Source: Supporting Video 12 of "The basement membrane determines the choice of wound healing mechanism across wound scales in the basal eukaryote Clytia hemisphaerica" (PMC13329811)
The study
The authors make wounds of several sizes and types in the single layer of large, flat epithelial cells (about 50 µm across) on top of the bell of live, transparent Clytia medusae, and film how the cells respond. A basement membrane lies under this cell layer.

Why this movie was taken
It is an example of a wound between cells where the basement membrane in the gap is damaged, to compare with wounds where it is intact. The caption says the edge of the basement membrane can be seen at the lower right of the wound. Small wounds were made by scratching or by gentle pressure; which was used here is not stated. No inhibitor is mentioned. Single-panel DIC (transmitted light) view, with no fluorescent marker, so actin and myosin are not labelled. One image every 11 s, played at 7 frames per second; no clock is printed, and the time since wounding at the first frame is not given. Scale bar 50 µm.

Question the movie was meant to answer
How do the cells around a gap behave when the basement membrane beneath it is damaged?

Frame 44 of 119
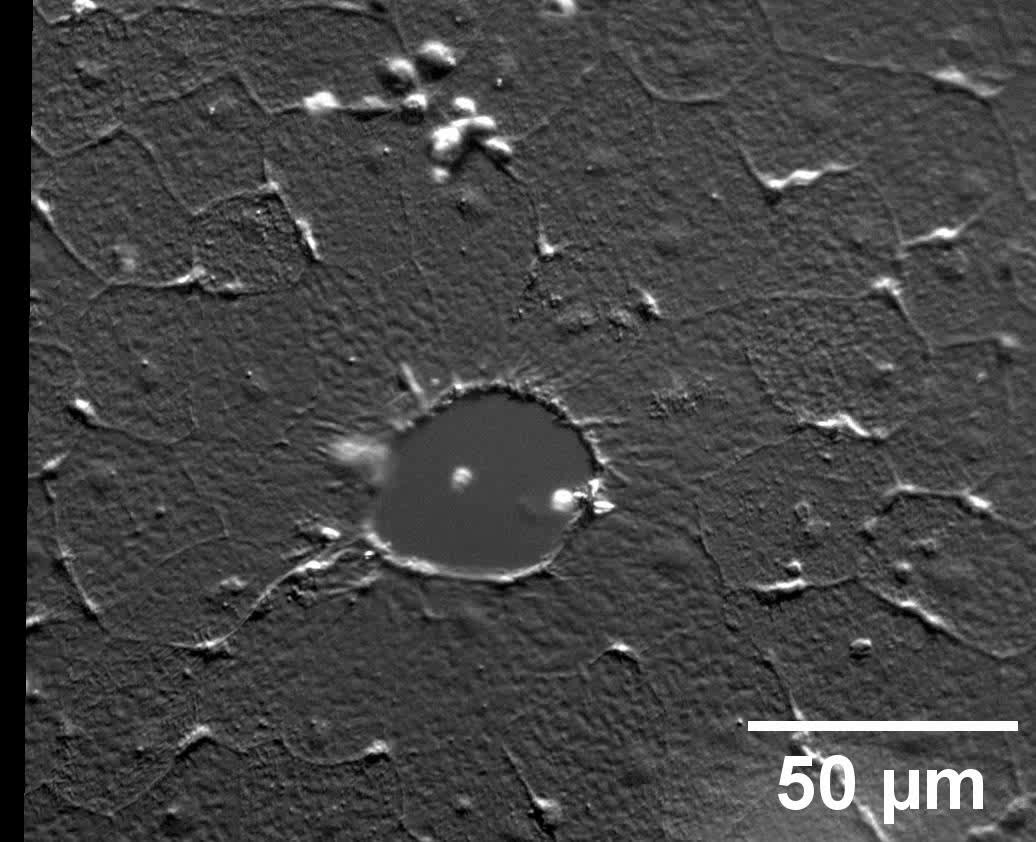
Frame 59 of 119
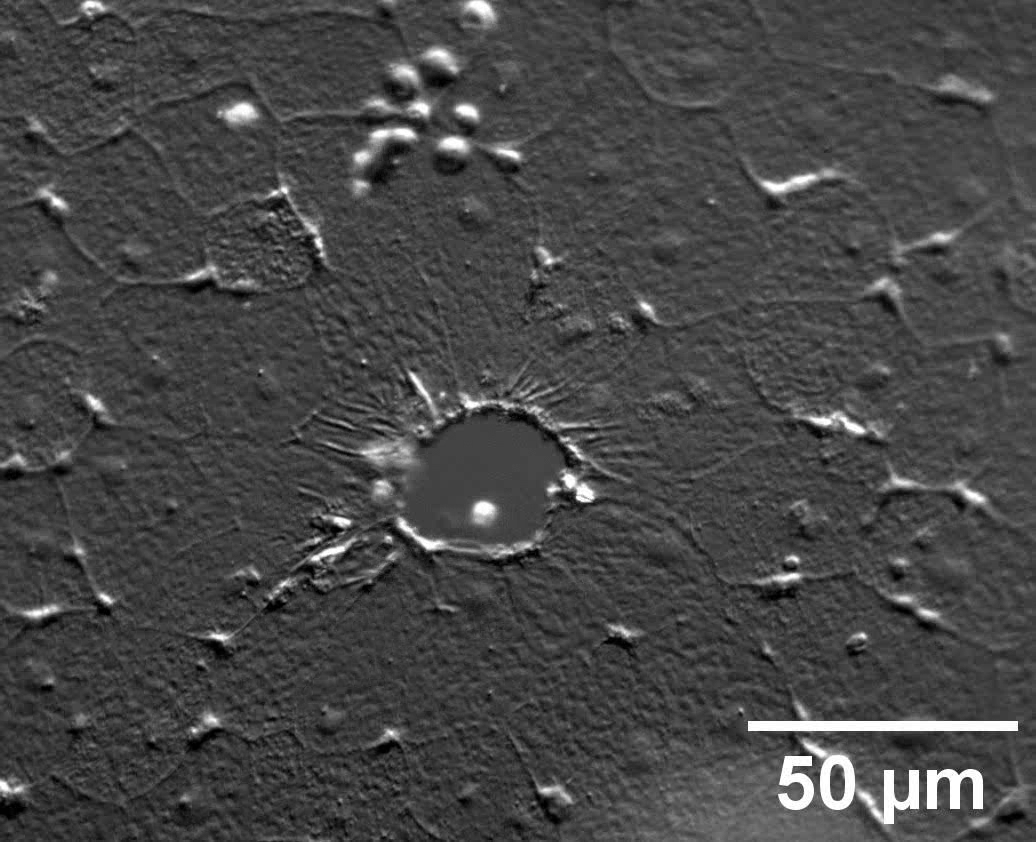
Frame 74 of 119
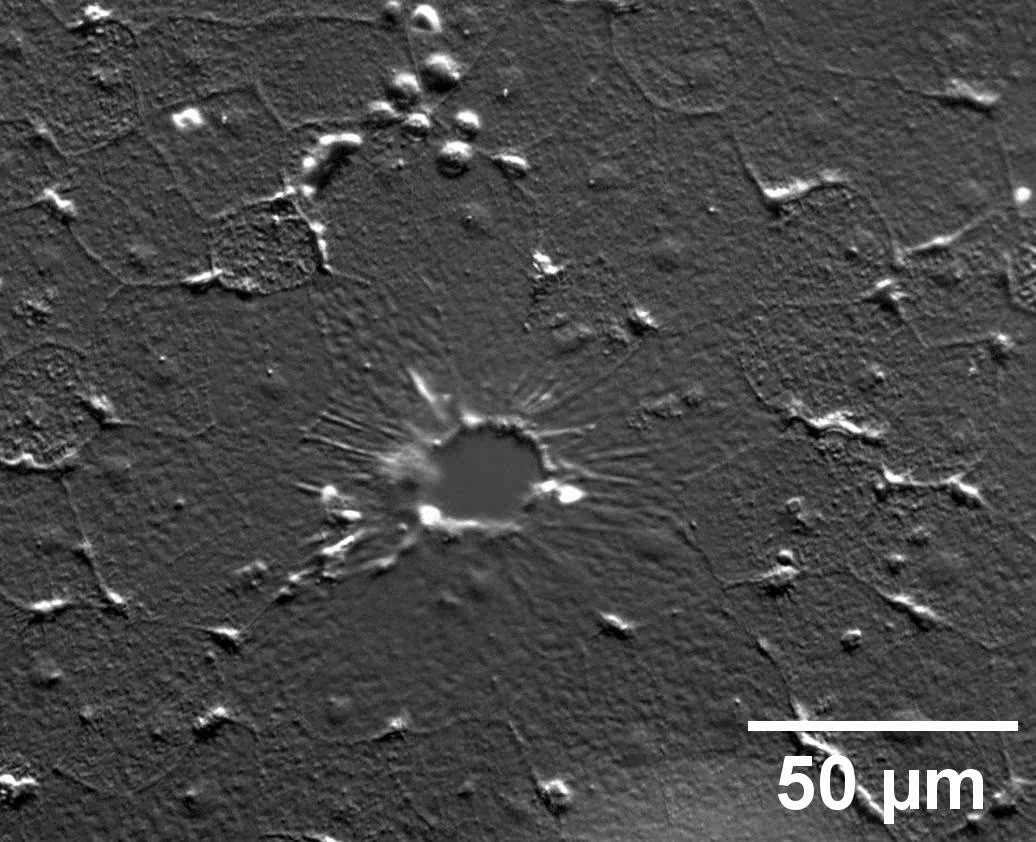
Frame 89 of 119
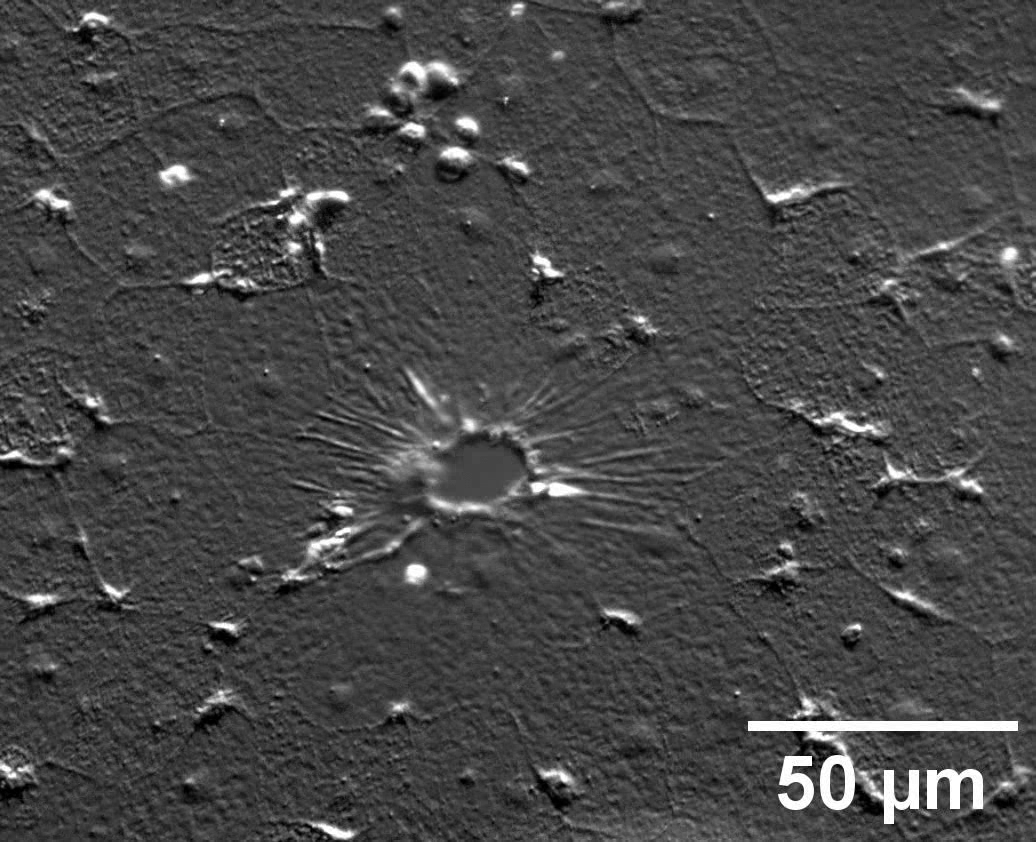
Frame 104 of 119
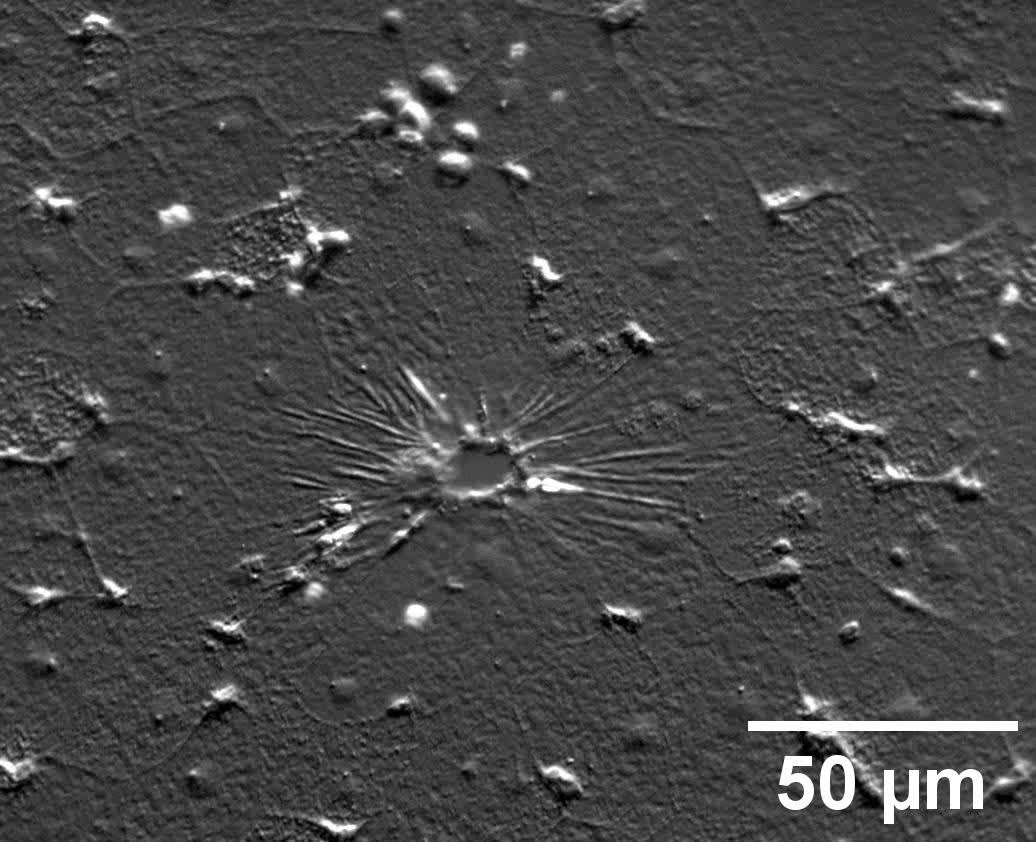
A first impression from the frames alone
The lower sector moves inward yet stays almost free of creases. Frames: by 104-119 long creases run left and right and shorter ones above, but tissue just below the gap remains smooth, although junctions there keep rising toward the rim. DIC shear can hide folds in one orientation and may exaggerate the left-right pattern, but it should affect vertical folds above and below similarly, so it does not easily explain this difference. Inference: creases may need coupling to a stiff basement membrane; where that membrane is torn or loose, probably on the lower-right side, the sheet could slide and contract smoothly. Crease absence might then mark damaged membrane.

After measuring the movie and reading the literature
Smooth lower side does not mark torn membrane
In one closing jellyfish wound the skin just below the gap looks crease-free partly because this microscope setting hides up-and-down creases, the skin just above looks nearly as smooth a little way out from the rim, and the lower right, where fainter creases do form, is where the supporting membrane was visibly still present rather than torn.

What could not be tested comes first. The claim that crease-free tissue marks damaged membrane needs labelled membrane and several damaged-membrane wounds; no other listed movie offers one, so everything here rests on 1 wound. A rotated-shear recording is also missing. One control could be run, and it partly went against my first reading.

The sheet below does move in: about 47 px (9 um) against 24 px above, frames 48-104 (similar), with a possible registration contribution.

Shear is nearly vertical (74-80 degrees in 6 of 6 frames), so steep creases lose contrast. The control was S9, a wound over intact membrane with nearly the same shear. The filter is weak there at 240-270 degrees too, but strong at 270-300 (8-40 in three focused frames), where the main movie gives only 3-9. So shear makes roughly 240-270 degrees uninformative, yet does not explain the smoothness from 270 to 300.

Is that smoothness special to the lower side? Opposite directions share fold orientation. Away from the rim, the upper side is about as smooth: at r 90-140, 84-96 degrees 1.38 versus 1.62 below, 96-105 2.47 versus 2.92, 105-118 5.87 versus 5.13. Against this, at r 50-80 the top is higher in every pair, in part because of debris at 90 degrees. The 'shorter creases above' seen by the first reader are thus real near the rim.

A further asymmetry survives: upper left exceeds lower right 19-21 to 7-9, without the giant 125-degree crease, though ridge counts are closer (2.7-2.8 versus 2.0). Lower-right folds do form, rising from 4.0 to 8.2 near the rim. Fine texture matches, so defocus is unlikely, and circumferential shortening is not lower there.

The proposed cause has the geography reversed. In frames 18-41 the membrane edge lies inside the lower-right rim; at 300 degrees it moves from 123 to about 102 px while the rim moves from 166 to 110. The sheet advances over membrane that is present, and Figure 5A marks that edge. The edge also moves, so it is partly dragged. What lies under the covered sheet is unseen.

The paper shows the starburst in Figure 5A, and Figure 7A draws radial creases for both intact and damaged membrane; the text examined does not discuss sectors. The nearest opened paper, PMC5735930, covers the switch to purse string. What remains new is one unexplained difference in crease strength in one wound.

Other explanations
R1 (first reader). Torn or loose membrane lets the lower-right sheet contract smoothly. For: a real 2-3 fold crease weakness at 312-330 deg, and S9, with membrane intact, creases below. Against: membrane is visibly present at the lower right; folds do form there; Figure 7A draws the same radial creases for damaged and intact membrane (a schematic). Needed test, not possible here: labelled membrane in several wounds. About 8%.

R2 (reverse). Membrane spread under the rim gives weak folds; an edge at the rim is gathered into tall creases. For: relative sliding at 300 deg, 1 of 1 unambiguous spoke analysed by hand. Against: the edge itself moves in about 22 px, so it is partly dragged; S9 has tall creases beside intact membrane, directly against a simple version. About 10%.

R3. Less hoop compression below. Against: -0.17 to -0.25 at 292-317 deg vs -0.07 to -0.13 at 113-137 in 3 of 3 settings; -0.12 to -0.15 at 270 vs -0.04 to -0.09 at 90 deg. For: the right flank, with long creases, has the strongest shortening in a check (-0.25), so anisotropic compression may contribute to flank versus top. The left (-0.15 at 180 deg) does not follow this well. About 12%.

R4. Defocus. Against: matched fine texture. For: focus loss does abolish the signal in S9 frame 85. About 5%.

R5. Shear alone everywhere. Against: S9 control at 270-300 deg and orientation-matched asymmetries. About 10%.

The remainder is mixture plus local heterogeneity.

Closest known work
PMC5735930 (opened; Kamran 2017, same laboratory): nearest. Same tissue; lamellipodia vanish at membrane tears and a purse string closes the rest. The passages read give no map of crease height by sector.
PMC4309897 (opened; Vedula 2015): closure over non-adhesive gaps by actin cable and tissue tension, in cultured keratinocytes; no fold map in the passages returned.
PMC7109029 (abstract only): wrinkling of thin films on compliant substrates.
Left as new: only a 2-3 fold upper-left versus lower-right difference in crease signal in one wound, cause unknown.

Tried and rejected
My first draft said that 'directly below' is no smoother than 'directly above' and that shear dominates at 80%; the added control narrowed this, because near the rim the top is higher and S9 shows folds at 270-300 deg. NCC point tracking was unstable near the rim and near drifting particles; dense flow with robust affine fits was used, and 225 deg remains unreliable. Spoke 290 was ambiguous and 310-320 were not used for rim radii. The rotated overlay was by eye only. In bottom 240-285 deg at r 130-180, late signal (4.3-4.9) exceeds the top (2.6), probably from a drifting particle.

